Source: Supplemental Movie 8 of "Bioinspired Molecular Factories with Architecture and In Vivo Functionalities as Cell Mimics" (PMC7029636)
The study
The authors make cell-sized compartments from giant plasma membrane vesicles, which bud from cultured human HepG2 liver carcinoma cells after a vesiculation buffer is added. Donor cells are first loaded with artificial cargo or made to overexpress proteins. The authors test what reaches the vesicles and how it behaves.

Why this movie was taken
It combines two cargoes. HepG2 donor cells overexpressed water-soluble eGFP (green) and took up polymersomes, polymer vesicles roughly 190 nm across, loaded with the red dye sulforhodamine B (SRB). Red therefore reports the SRB dye carried by polymersomes and green reports the soluble protein; there is no separate membrane marker. Imaging is by confocal laser scanning microscopy, with both colours overlaid in a single panel. Scale bar 15 µm. The frame interval and total time are not stated and no clock is printed. The first and last frames show different views; whether the file joins more than one recording is not stated.

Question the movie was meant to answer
Where are the red and green signals relative to each other and to the vesicles, and how does each behave over time?

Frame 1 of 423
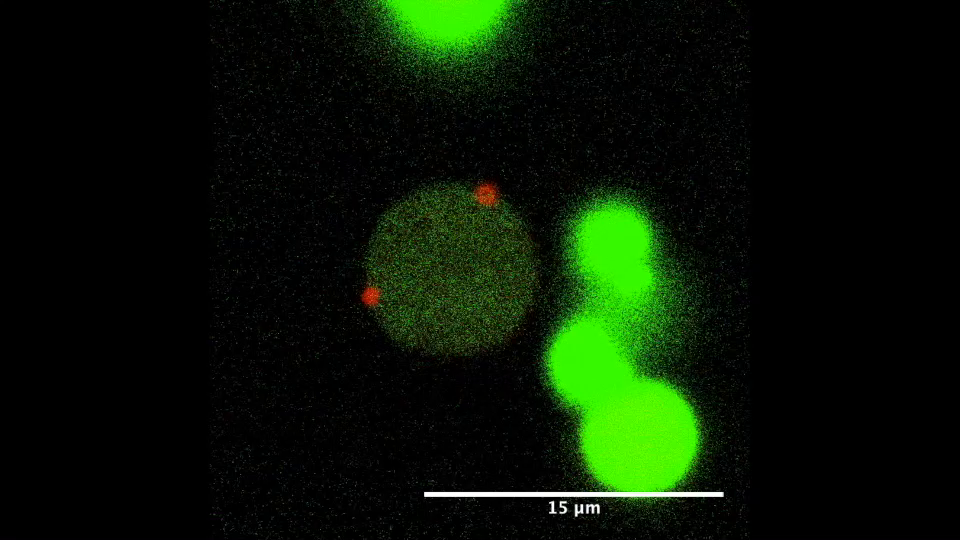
Giant plasma membrane vesicles are blebs that detach from a cell when vesiculation buffer loosens the plasma membrane from the cortical actin. Each seals in a sample of its donor's cytosol, without a nucleus and largely without a working cytoskeleton. Here the HepG2 donors supplied two cargoes: soluble eGFP, which should fill any open lumen, and SRB-loaded polymersomes, which cells generally take up by endocytosis and may still hold in endosomes. The movie tests whether both reach the same vesicle and whether the polymersomes move freely or stay bound.

At the start, the central vesicle, about 8-9 µm across, holds dilute eGFP spread evenly through its lumen, so the protein is dissolved and not visibly compartmentalised. Its neighbours are so rich in eGFP that they saturate the detector, probably because they came from donors expressing far more. The polymersome cargo is instead concentrated in two SRB spots at the central vesicle's edge. Each is roughly 1 µm wide, too large to count as one 190 nm polymersome by size alone; clusters, a loaded endosome, or blur from optics and motion could explain it. Without a membrane marker, one frame cannot tell whether they lie just inside the membrane or stick to its outside; their movement may help. The faint diffuse SRB-channel signal in the lumen could be leaked dye or eGFP bleed-through.

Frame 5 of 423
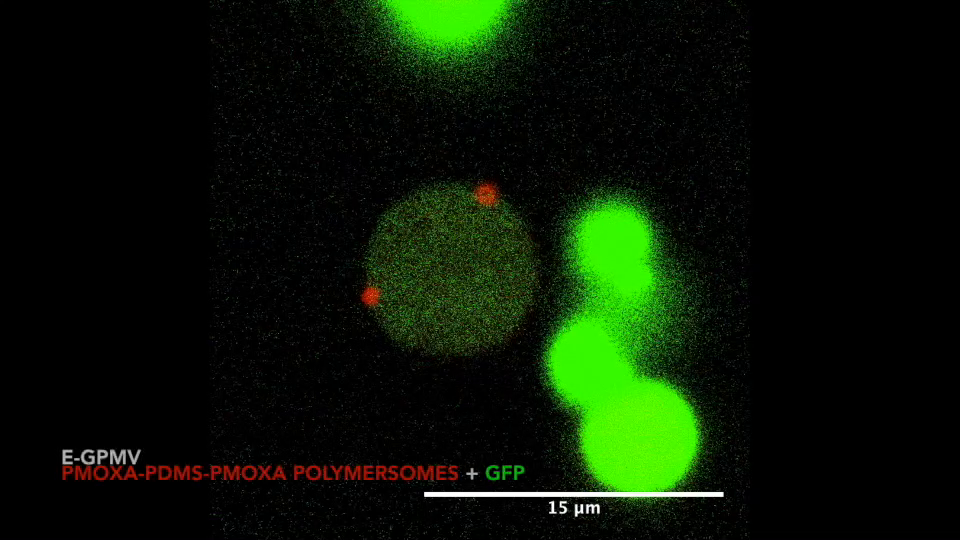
The vesicles and both cargoes show no change: the two SRB spots stay at the central vesicle's edge and eGFP stays evenly spread in its lumen. Even the speckled detector noise appears to repeat, so this is probably one image held while the caption fades in, and the stillness is not evidence that the polymersomes are bound.

The caption does identify the carrier as PMOXA-PDMS-PMOXA, a triblock copolymer whose hydrophobic PDMS middle forms the polymersome wall and whose hydrophilic PMOXA ends face water on both sides. In other work, such walls are tough and poorly permeable to charged, water-soluble dyes like SRB. That fits SRB remaining concentrated in spots, and makes slow leakage a less likely source of the faint luminal signal, though rupture inside the donor cell is not excluded. PMOXA also tends to resist nonspecific adhesion, so if the spots later prove fixed to the edge, an enclosing endosome or a tether would be worth considering.

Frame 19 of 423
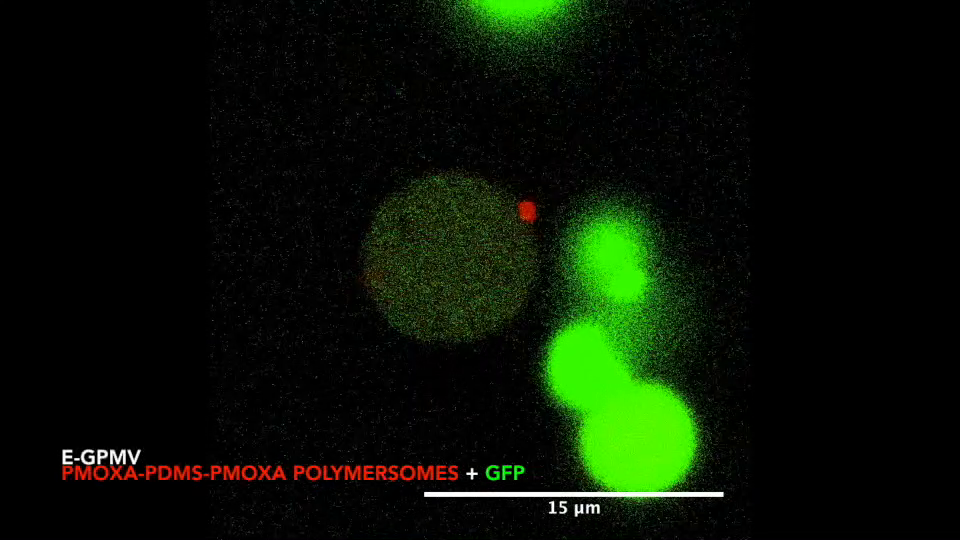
The polymersome cargo is mobile, yet it keeps to the vesicle's rim. The two SRB spots close from about 130° apart to about 85° as one dims near the top, then stand about 130° apart again one scan later. If these are the same two spots, simple in-plane rotation of the vesicle would not explain this, so they probably move independently, although the dim spot may have been passing over the curved membrane out of focus. Both then fade, and one returns bright farther round the rim while the other is only a weak patch on its own side. This fits excursions through the thin optical section better than dye loss.

Confinement near the membrane with sideways mobility suggests a loose tether or attachment to fluid lipid, driven by Brownian motion; no motor is needed. The final spot is centred about a quarter of a micrometre beyond the eGFP boundary, but the vesicle was moving away from that side, so movement between channel scans could produce the offset. Neither enclosure nor outside attachment is shown.

Soluble eGFP still fills the lumen evenly, but its displayed brightness drops by about 16% with no change in vesicle size. Photobleaching by the repeated scans is the likeliest cause; slow loss is not excluded, since other work found many such vesicles permeable to a 10 kDa dextran (PMC5751824).

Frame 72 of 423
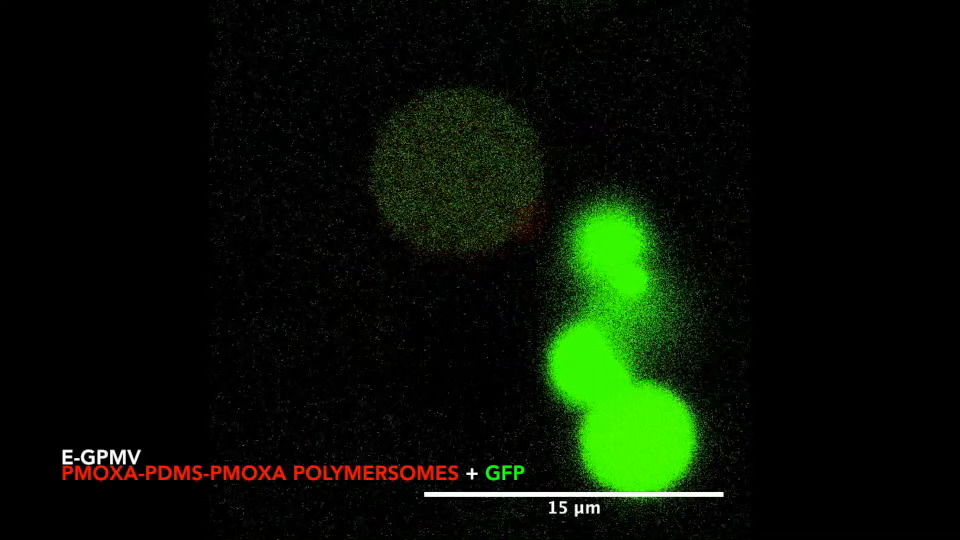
The polymersome cargo stays associated with its vesicle as the vesicle drifts by about half its diameter, which argues against SRB particles that only happened to lie nearby. The net drift suggests fluid flow more than random diffusion of so large a body, and the eGFP-rich vesicle at the field's top edge also leaves during this interval. The bright neighbours in the clump barely move, so they are probably stuck to each other or to the surface.

The second SRB spot returns on the opposite rim for several scans and fades again, supporting the reading that cargo leaves the focal plane and is not lost. The nearer spot wanders along the rim with a net swing of roughly 70° in one direction, vanishing once and coming back sharp, then broadens as it dims. Defocus explains this better than bleaching, which would not widen it.

This spot alternately overlaps the eGFP lumen and lies beyond its edge. The offset mostly follows the vesicle's own motion: spots tend to sit outward on the trailing side and inward on the leading side, as expected if SRB is recorded slightly before eGFP. The excursions are therefore not evidence for outside attachment, and the side is unresolved. eGFP remains even and vesicle size is steady; its brightness falls by a further 10%, more slowly than before.

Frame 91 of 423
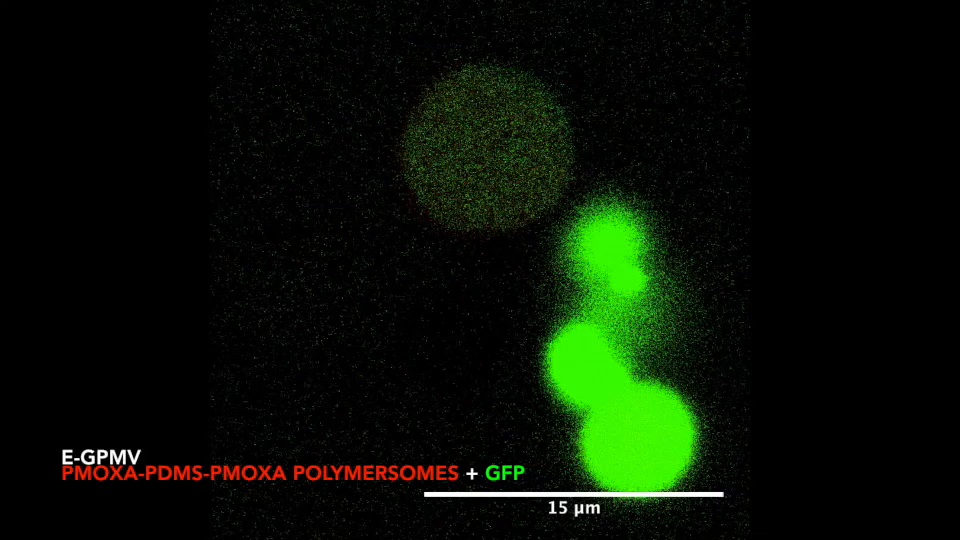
The polymersome cargo keeps moving in and out of the optical section while staying at the vesicle's rim. The near-side spot fades, SRB spots then show on opposite sides, and the far one sharpens into a bright point before both are lost again. That recovery weakens bleaching or dye loss as the cause of the earlier dimming. In focus, the spot is only about half a micrometre wide, so the earlier 1 µm estimate probably included blur, and one or a few polymersomes become more plausible.

An SRB particle also appears briefly well away from any visible eGFP vesicle, so not all SRB cargo is enclosed with eGFP. It may be a free polymersome, a cluster or material in an eGFP-free vesicle. Free particles would supply cargo for outside attachment, but the sharp spot sits at or just within the eGFP edge, so the side remains unresolved.

A small eGFP-filled body, probably a minor vesicle, drifts past the clump and disappears from view. The central vesicle keeps its size and even eGFP as it drifts.

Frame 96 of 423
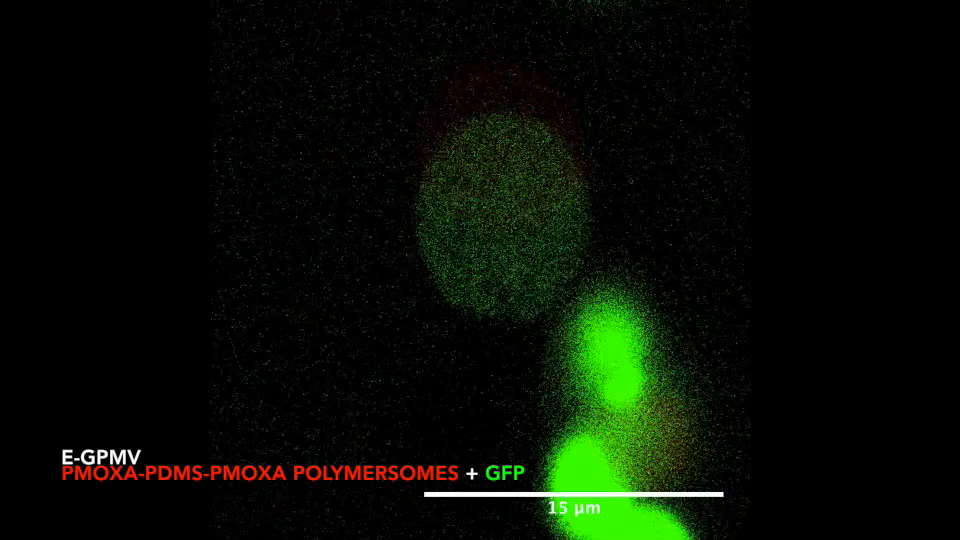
The vesicles are carried together and do not appear to be responding biologically. The central vesicle and the clump, which had hardly moved before, shift by several micrometres in the same direction, so a stage move is more likely than flow. The central vesicle's oval outline is probably scan distortion during that move, not membrane deformation. Its eGFP is still evenly spread, and no distinct SRB spot is in focus.

The vesicle's faint SRB-channel disc lags behind its eGFP disc, so the two channels apparently sample different moments, with SRB recorded first. This supports reading the spots' earlier excursions beyond the eGFP edge as motion between scans, and they say nothing about which side of the membrane the cargo occupies.

A similar faint SRB-channel patch lies near where the largest eGFP-rich vesicle had been. Diffuse signal thus occurs in more than one vesicle, but released SRB and eGFP bleed-through both remain possible.

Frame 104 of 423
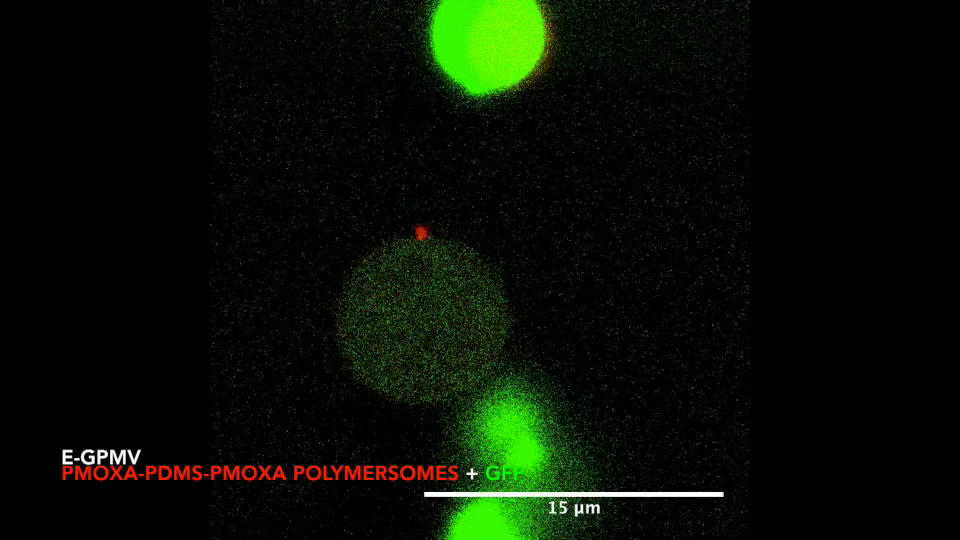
The SRB cargo stays with the central vesicle while the whole sample is repositioned. The vesicle, the clump and a bright eGFP-rich vesicle that now enters view shift together in two steps, supporting a stage move. The central vesicle is round again with eGFP still even, so its earlier oval outline was scan distortion and its membrane shows no sign of damage.

One SRB spot is back in focus at the rim and is carried along through the second step. It is only about half a micrometre wide and its centre lies on the eGFP edge to within about 0.15 µm. The channel lag, seen as sideways displacement of the bright vesicle's SRB-channel signal, runs mostly along this part of the rim and should push the spot inward or outward very little. The cargo is therefore at the membrane, but an offset this small is below the resolution limit and favours neither side.

The newly visible vesicle has clear diffuse SRB-channel signal while the clump shows little. Different loads of released dye could explain this, but eGFP saturation hides the true ratios, so bleed-through remains possible.

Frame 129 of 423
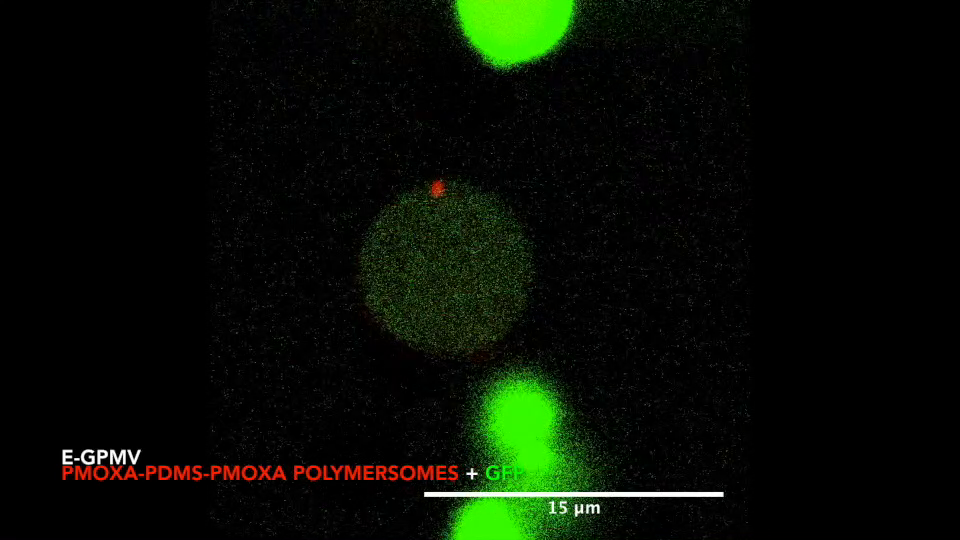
The central vesicle is probably rotating at times as it drifts, carrying its attached cargo with it. The SRB spot leaves the optical section, then two spots return on nearly opposite sides of the rim. At first they shift by about 10° in opposite directions; in the next step both turn about 30° the same way. Rolling in gentle flow, or lipid flow in the membrane, could move both in that step, while the opposed shift suggests some independent movement as well. The vesicle travels nearly 3 µm away from the clump, so this is not just a stage move.

As it moves, the upper spot lies inside the eGFP edge and the opposite one outside, by about half a micrometre each. A shared channel lag during motion explains both, so neither position shows which side of the membrane the cargo occupies.

The lower spot has since faded to at most a trace. An SRB object without visible eGFP briefly appeared near the bright vesicle, again showing that some cargo is separate. The central vesicle's eGFP stays even.

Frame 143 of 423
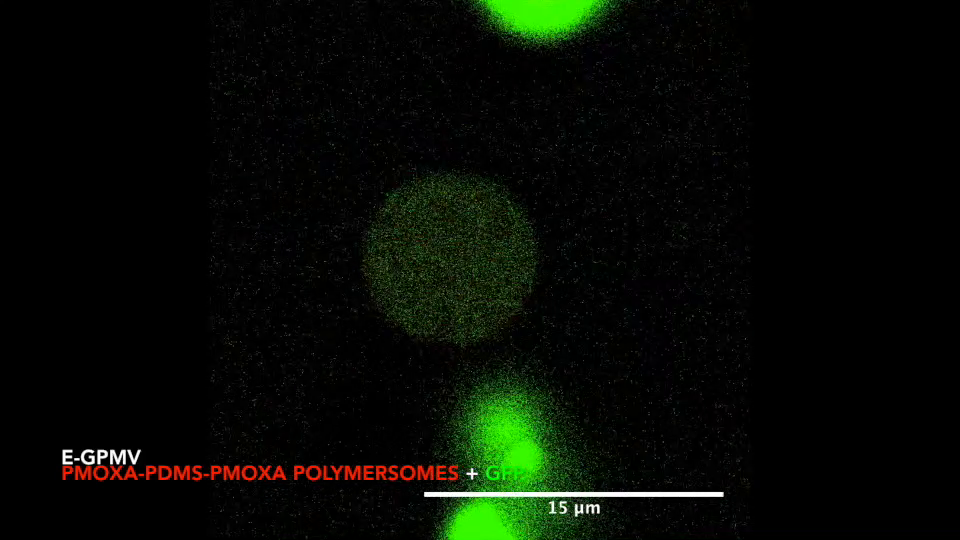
The polymersome cargo again leaves the optical section while the vesicle keeps its eGFP. The sharp SRB spot first slips roughly 1 µm along the rim, at or just within the eGFP edge, then disappears within a few frames and does not return. Any trace on the opposite rim, close to the clump's glow, is too weak to follow, so this interval neither supports nor weakens a shared rotation.

The upper eGFP-rich vesicle in the clump and its small neighbour blur and dim as the spot vanishes, then partly recover. Their eGFP was therefore not lost; a changing focal height, or vertical motion of the clump's top, is likelier. A focus shift may have helped hide the SRB spot, but because the spot stays absent, the cargo has probably also moved around the vesicle.

The central vesicle's size and even eGFP barely change here, so no rupture or rapid leak occurs. With no clear SRB spot, this interval cannot settle which side the cargo occupies.

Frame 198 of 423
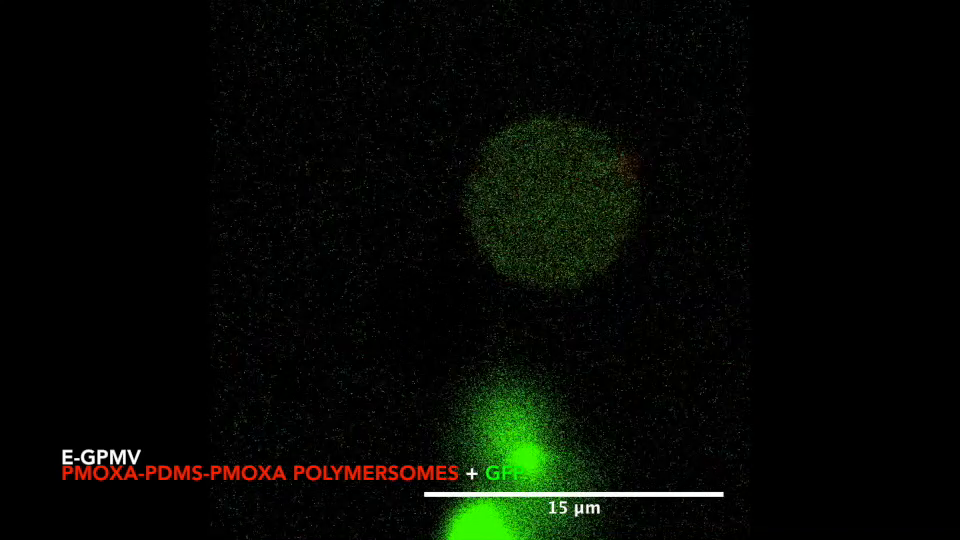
The central vesicle drifts freely through the buffer while keeping its soluble cargo. It moves nearly 6 µm in a fairly steady direction as the clump stays in place, and the bright eGFP-rich vesicle leaves the field early on in a broadly similar direction. Gentle flow past a stuck clump is therefore likelier than a stage move. Its diameter holds near 8.6 µm and its eGFP stays even, with no sign of rupture.

The polymersome cargo comes and goes at the rim. An SRB spot appears on one upper flank, fades to a trace, then snaps into focus around frame 173 as a bright point about 0.6 µm wide, before nearly vanishing in the next scans. A spot dimming and regaining full sharpness at nearly the same place is crossing the optical section, not losing dye. After a gap, a faint patch appears on the opposite flank; one body that moved cannot be told from two. The sharp spot is centred on the eGFP edge, so the side remains unresolved. A much brighter SRB particle appears briefly several micrometres from any visible eGFP, again showing separate cargo.

The clump's upper vesicle blurs again while its small neighbour mostly stays bright, which favours that vesicle moving vertically over a general focus shift, although saturation could mask dimming in the neighbour.

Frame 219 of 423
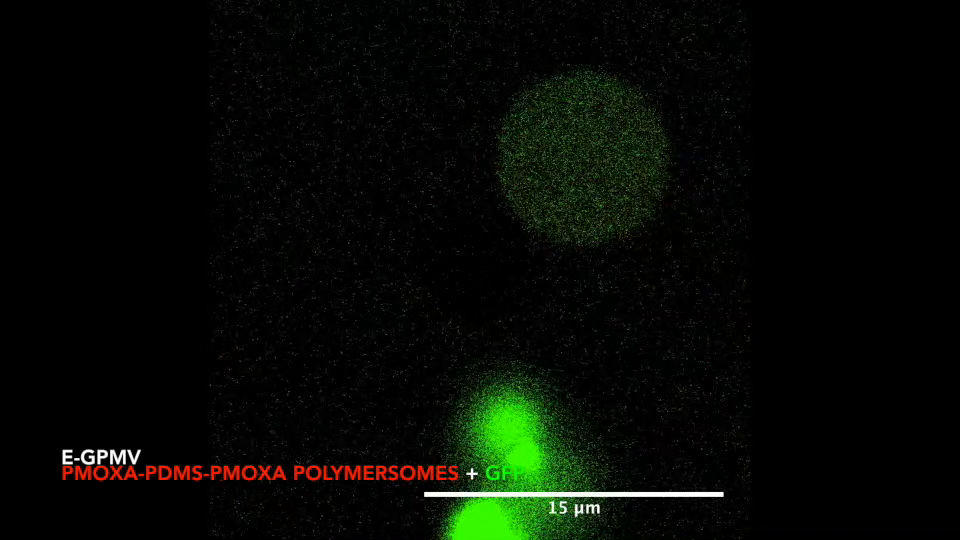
The central vesicle keeps wandering while its membrane holds the soluble cargo: its diameter stays near 8.7 µm and eGFP remains even. It travels nearly 3 µm farther from the clump, but in uneven steps that turn sideways, then away, and finally slightly back. Weak flow plus Brownian or convective jostling therefore fits better than the steady flow I favoured.

The SRB patch on its upper flank disappears between scans, and no distinct spot is in focus at the end. The polymersome cargo has probably moved out of the section again, though detachment cannot be excluded until it returns. An irregular SRB patch appears briefly more than 10 µm from any visible eGFP, perhaps a free cluster or cargo in an eGFP-free vesicle.

A tiny eGFP-filled body passes the clump, then blurs away. The clump's upper vesicle regains brightness, confirming retained eGFP. Its small neighbour also softens and recovers, so a shared height or focus change now seems more plausible than I suggested.

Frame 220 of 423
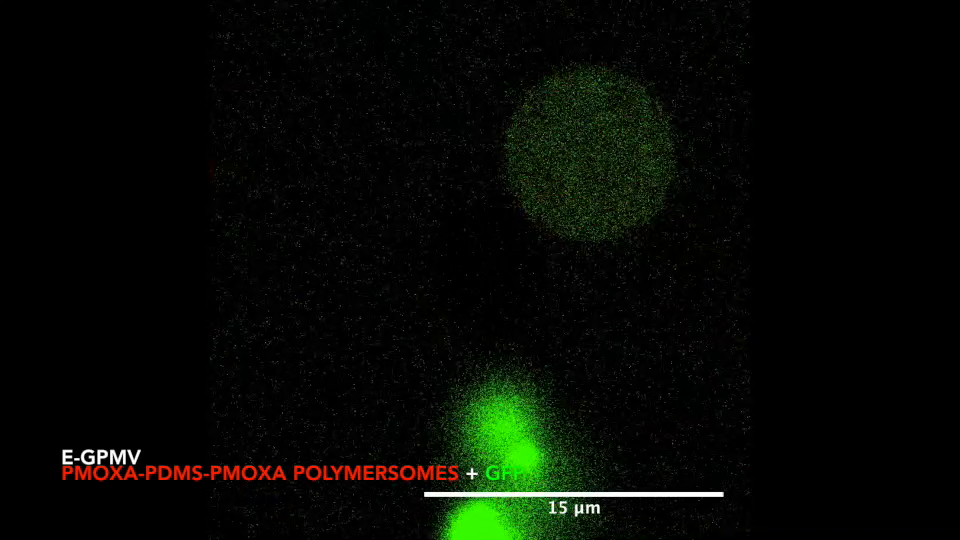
The system barely changes over this single frame. The central vesicle takes one more small step, about 0.4 µm, mostly sideways and slightly away from the clump. A step this size fits the jostling by weak flow and Brownian or convective motion described before. Its diameter and even eGFP are unchanged, so its membrane still holds the soluble protein.

No SRB spot returns to the vesicle's rim, so the polymersome cargo is still either out of the optical section or detached, and one frame cannot separate these. A very faint SRB trace at the far edge of the field, well away from any eGFP, may be another separate particle but is too weak to rely on.

The clump's upper vesicle dims slightly while its small neighbour stays bright. This leans back toward that vesicle rocking in height on its own, but the change is small and saturation could hide dimming in the neighbour.

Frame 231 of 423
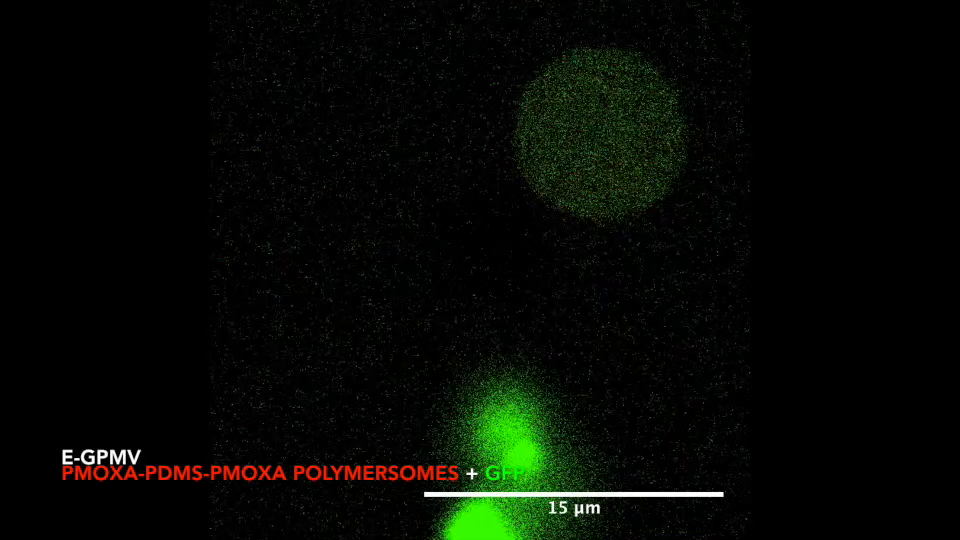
The central vesicle is still being moved passively by the buffer while it keeps its eGFP. It travels about 1.2 µm farther from the clump, mostly in a single shift midway through the interval, and the near-stationary clump rules out a stage move. Its round outline, steady diameter of about 8.6 µm and even eGFP indicate a membrane that is still sealed. For a sphere this size in water, Brownian motion alone would typically need several seconds to cover that distance, so without the frame interval flow cannot be separated from diffusion.

The noise repeats on either side of the shift, so some scans are shown more than once; pauses like these, and the "uneven steps" I described earlier, are therefore partly a playback effect.

No SRB spot returns to the rim. The polymersome cargo may sit above or below the optical section, but its longer absence makes detachment somewhat harder to dismiss. The faint SRB trace at the field's far edge also disappears, so it remains unreliable.

